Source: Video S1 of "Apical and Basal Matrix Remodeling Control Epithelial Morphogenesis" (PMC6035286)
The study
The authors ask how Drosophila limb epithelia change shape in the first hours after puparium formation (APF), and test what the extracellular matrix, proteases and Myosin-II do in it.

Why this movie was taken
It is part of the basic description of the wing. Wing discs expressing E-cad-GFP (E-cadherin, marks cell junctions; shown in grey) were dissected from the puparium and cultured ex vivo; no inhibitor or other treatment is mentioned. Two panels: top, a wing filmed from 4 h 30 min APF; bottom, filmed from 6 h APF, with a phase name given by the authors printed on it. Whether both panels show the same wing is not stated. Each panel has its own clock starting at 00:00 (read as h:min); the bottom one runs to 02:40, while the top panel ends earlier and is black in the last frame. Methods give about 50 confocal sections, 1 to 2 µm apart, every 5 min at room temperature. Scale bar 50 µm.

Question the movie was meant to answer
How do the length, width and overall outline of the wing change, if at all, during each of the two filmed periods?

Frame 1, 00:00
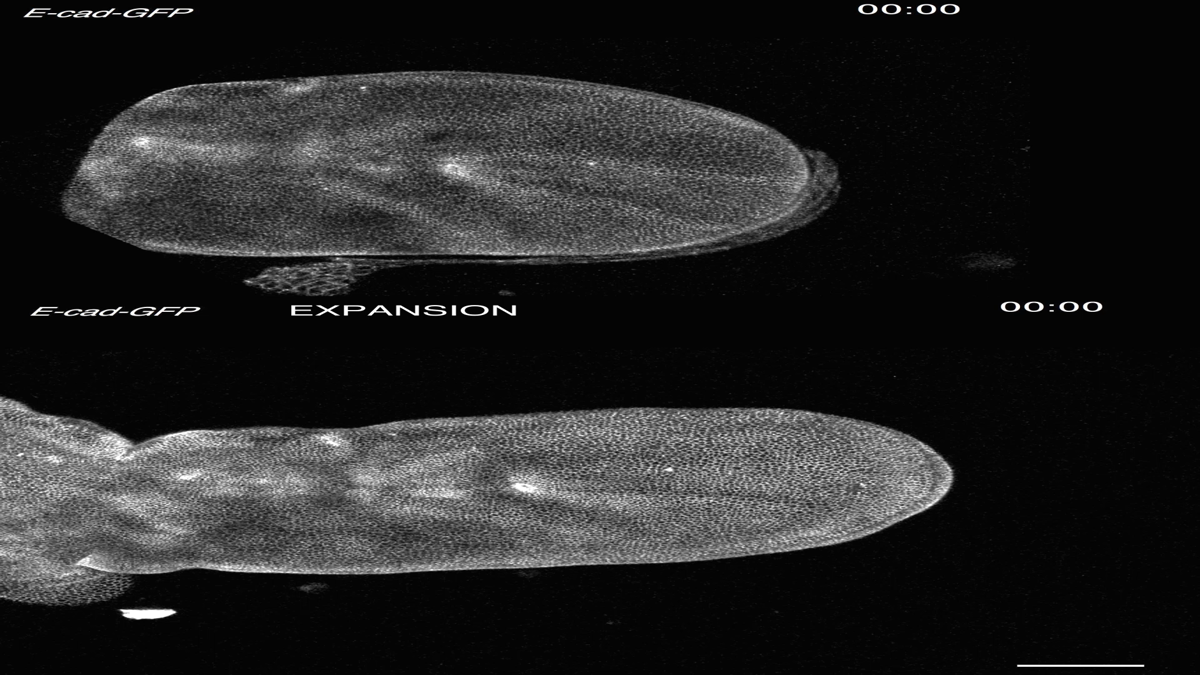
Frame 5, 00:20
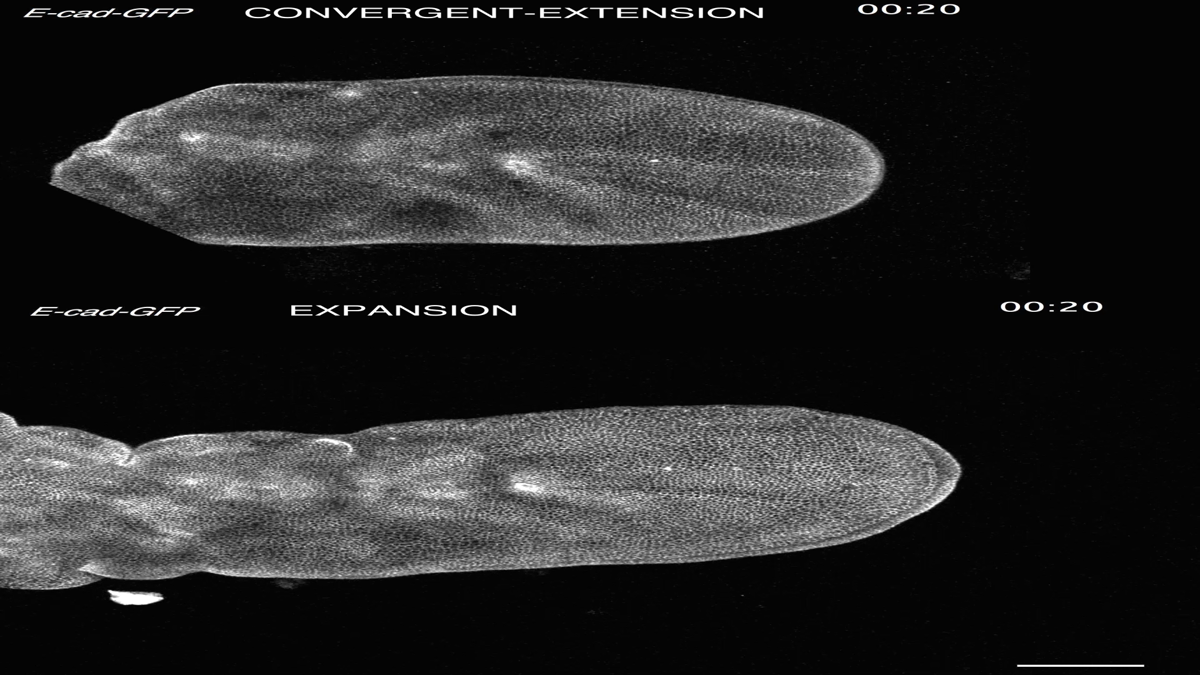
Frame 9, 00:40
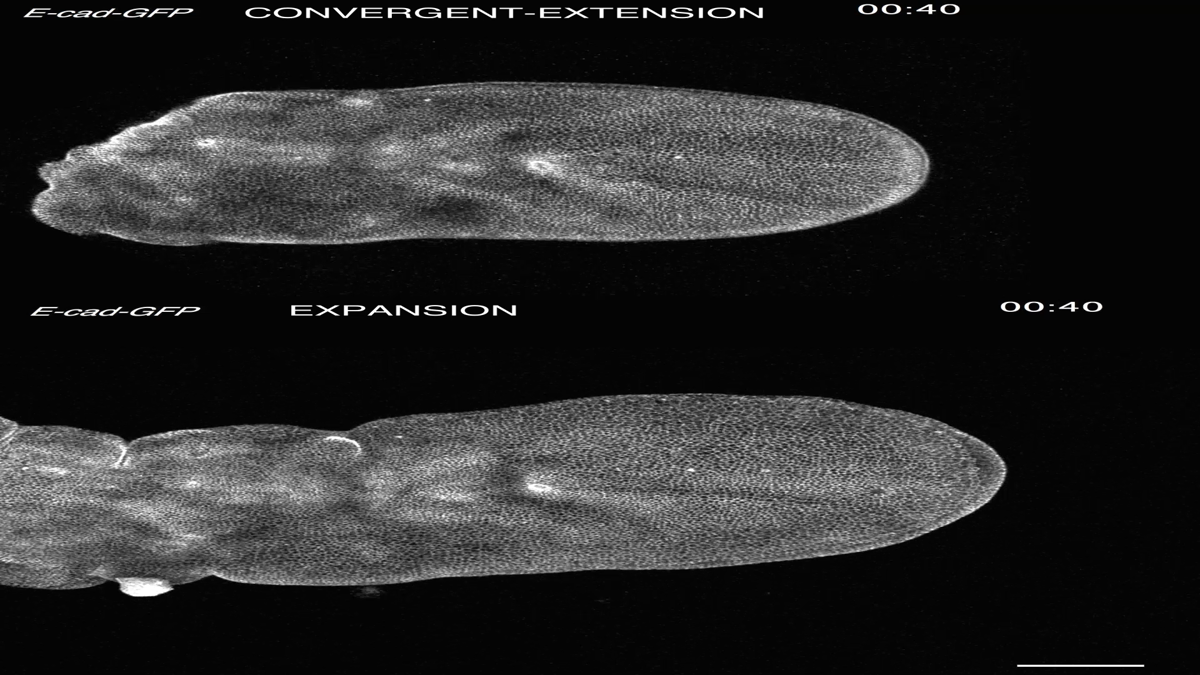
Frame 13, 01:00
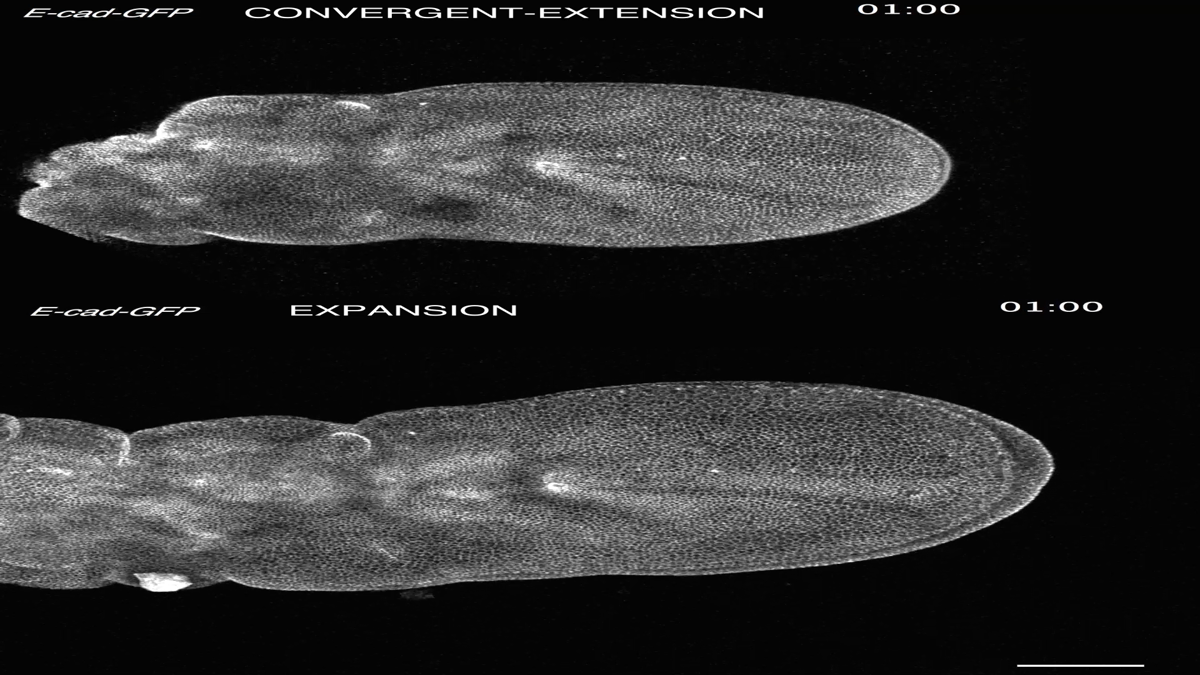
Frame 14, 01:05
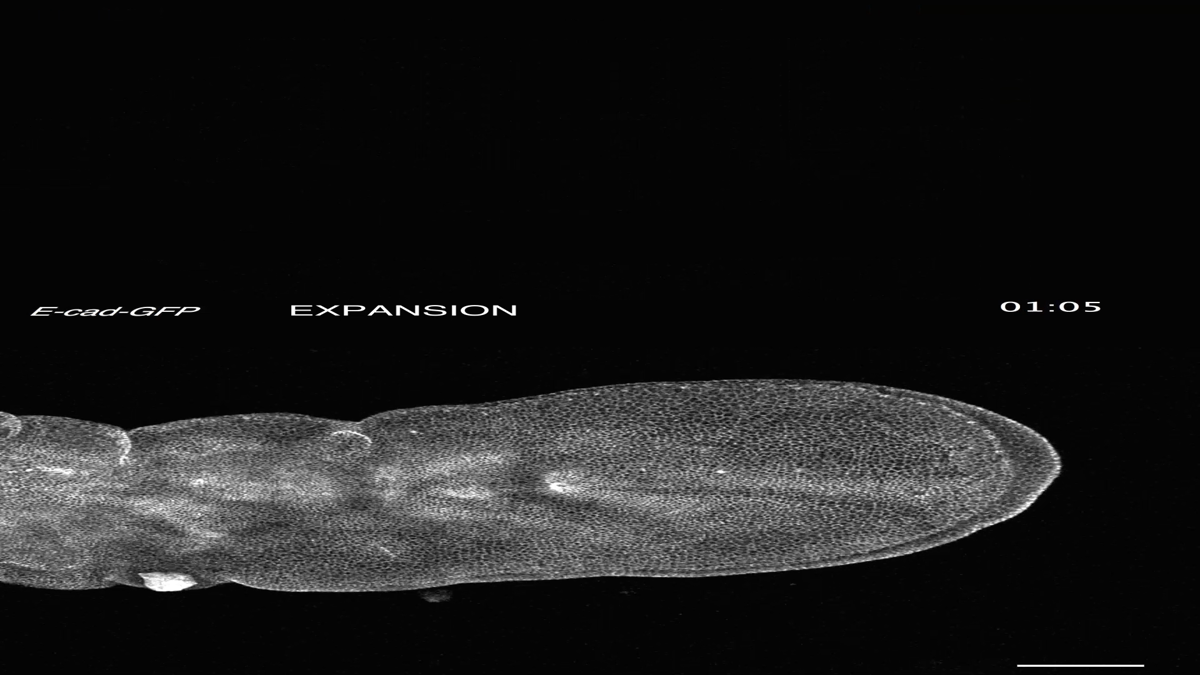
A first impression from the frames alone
Expansion may start in one half of the blade and reach the other later. The notes treat widening as one number. By eye, using the persistent midline spot as a divider, the half on the side of the notched, fold-bearing margin gains nearly all the width up to about 01:00 (its half-width rises by roughly 40-50%). The opposite half gains only about 10% by then and catches up mostly after 01:10. From about 01:15 the apices in the early half also look larger and more open than those across the band. If real, cells in the two halves, perhaps the anterior and posterior compartments, release or flatten at different times. A roll of the sac about its long axis could shift apparent width from one half to the other, and a roll is suspected at 01:10-01:15. Total width also rises before then, so roll alone does not explain the early gain.

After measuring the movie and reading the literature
Lopsided wing widening is probably mostly rolling
In one cultured fly wing, one half appears to widen about half an hour before the other, but stretching along the wing's length, which rolling should barely change, is much more even, so most of the lag is probably the wing tilting and flattening under the microscope.

The test that would settle this, measuring each half on the unrolled surface, needs the z-stack and cannot be run here. What follows concerns one wing.

After the peripodial covering is shed, cells of the fly wing flatten and the blade spreads. The source paper calls this late spreading isotropic and describes it with one width, one area and pooled cells. The first reader noticed that the notched half seemed to widen before the other.

The lopsided widening is there in the film. From 00:00 to 01:00 the notched half gains 30% at the midline spot and 41% at a second landmark, the other half 5% and 13%. Cell texture agrees: transverse strain favours the notched side in 11 of 11 steps over frames 4-15, then in only 3 of 17. Synthetic strains were recovered well. Two parts of the description need correcting. The catch-up is partial, and the larger apices on the notched side were already there in the first frame (7.7 v 6.5 px spacing).

Does one half expand first? The film is a flat view of a curved sac. Rolling about the long axis moves apparent width between sides but should barely change length along it, so length is the fairer test. Lengthwise strain is much less sided: 15.6% against 11.7%, where width gives 34% against 10%. In the distal third it is nearly equal, 16.1% against 15.3%, while width is 39% against 13%. In the central blade the width strains lie above and below the lengthwise value, and the notched outer edge stretches 57% across but 16% along, as a flattening edge would. An evenly expanding ellipse rolled 15-20 degrees from a slight tilt gives roughly the measured half-widths, though its thickness and tilt were chosen. An earlier-stage control wing also changed width unequally with equal lengthwise strain.

Some measurements go against this. Lengthwise strain also begins about 8 minutes later on the other side and reaches half its value 8-15 minutes later, beyond fit error, against 29-43 minutes for width. Tissue seems to emerge at both margins, and roll does not explain the late catch-up. A short true lead of the notched half therefore remains possible, or leftover curvature error.

No other opened movie shows a whole wing in this phase. The papers searched do not report a half-by-half lag. Anterior-biased Stubble in the larval disc is a lead for a cause, but it is untested, which half is anterior is unknown, and apical matrix is nearly gone by 5 h APF. I judge the large lag mainly a projection effect (about 65%), with roughly one chance in six of a real biological lead.

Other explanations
1) True regional timing difference, notched half leading; about 25% for more than 10 min. For: transverse order 11 of 11 steps then reversed (3 of 17); PD order 8 of 11 then 6 of 17; PD onset lag 8 min and half-time lag 8-15 min; PD cell spacing +22% v +16%. Against: PD sidedness is mostly confined to the proximal third; one wing; PD strain on a curved sheet can carry projection error.
2) True widening of one half without a PD counterpart; about 7%. Against: pooled segmented cells stay isotropic in this phase (Fig 3G), though the authors did not split halves.
3) Tracking or landmark error; about 3%. Outline, two landmarks and flow agree; synthetic controls and 5 of 5 dividers hold.
4) Unfolding of the longitudinal vein-like band as part of the late lower-half gain: lower inner band 18.6% transverse v 2.4% PD after frame 21. An add-on, inferred.

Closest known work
Nearest: PMC6035286 (source, passages and figures opened): same movie; whole-wing isotropic expansion, no half-by-half timing. What is left as new is only the sided timing in one projected wing, probably geometric.
PMC11637009 (passages opened): wing eversion to 6 h APF in explants by multi-angle light sheet, areas mapped on the true surface; radial and margin-linked patterns; the correction needed here; mostly earlier stages, and passages read show no A/P timing difference.
PMC3737175 (passages opened): in third-instar wing discs Stubble, the apical-matrix protease of the source paper, is mainly anterior because engrailed represses it; a possible molecular reason, but no expansion measured.
PMC13728232 (keyword search; abstract): local collagen IV loss precedes curvature inversion of the early pupal disc; no A/P comparison found.
PMC10897427 (passages opened): later pupal stages.
Five searches found no report of one half of the prepupal blade expanding first.

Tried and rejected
Transverse cell spacing by autocorrelation: about 3 px, at the resolution limit. First point tracking lost about 40% of points at frames 15-16; replaced by dense per-step flow. S5 as replicate: upper field PD 10.7, transverse 0.0; lower 14.2 and 10.5; noisy, unknown side. S7 control: transverse -23.0 v +2.9 with PD -10.8 v -11.3; half-widths about its bright spot 129->99 and 116->105 px, a weaker asymmetry than the strain suggests; tracking weakened at step 5 and the panel brightens. Main top panel: steps 1 and 5 had few vectors, not relied on. Rigid roll alone: fails on both margins and on the late catch-up, so flattening was added. An earlier estimate of near-equal PD timing (5-10 min) was replaced by the computed lags in a check, which are somewhat larger.

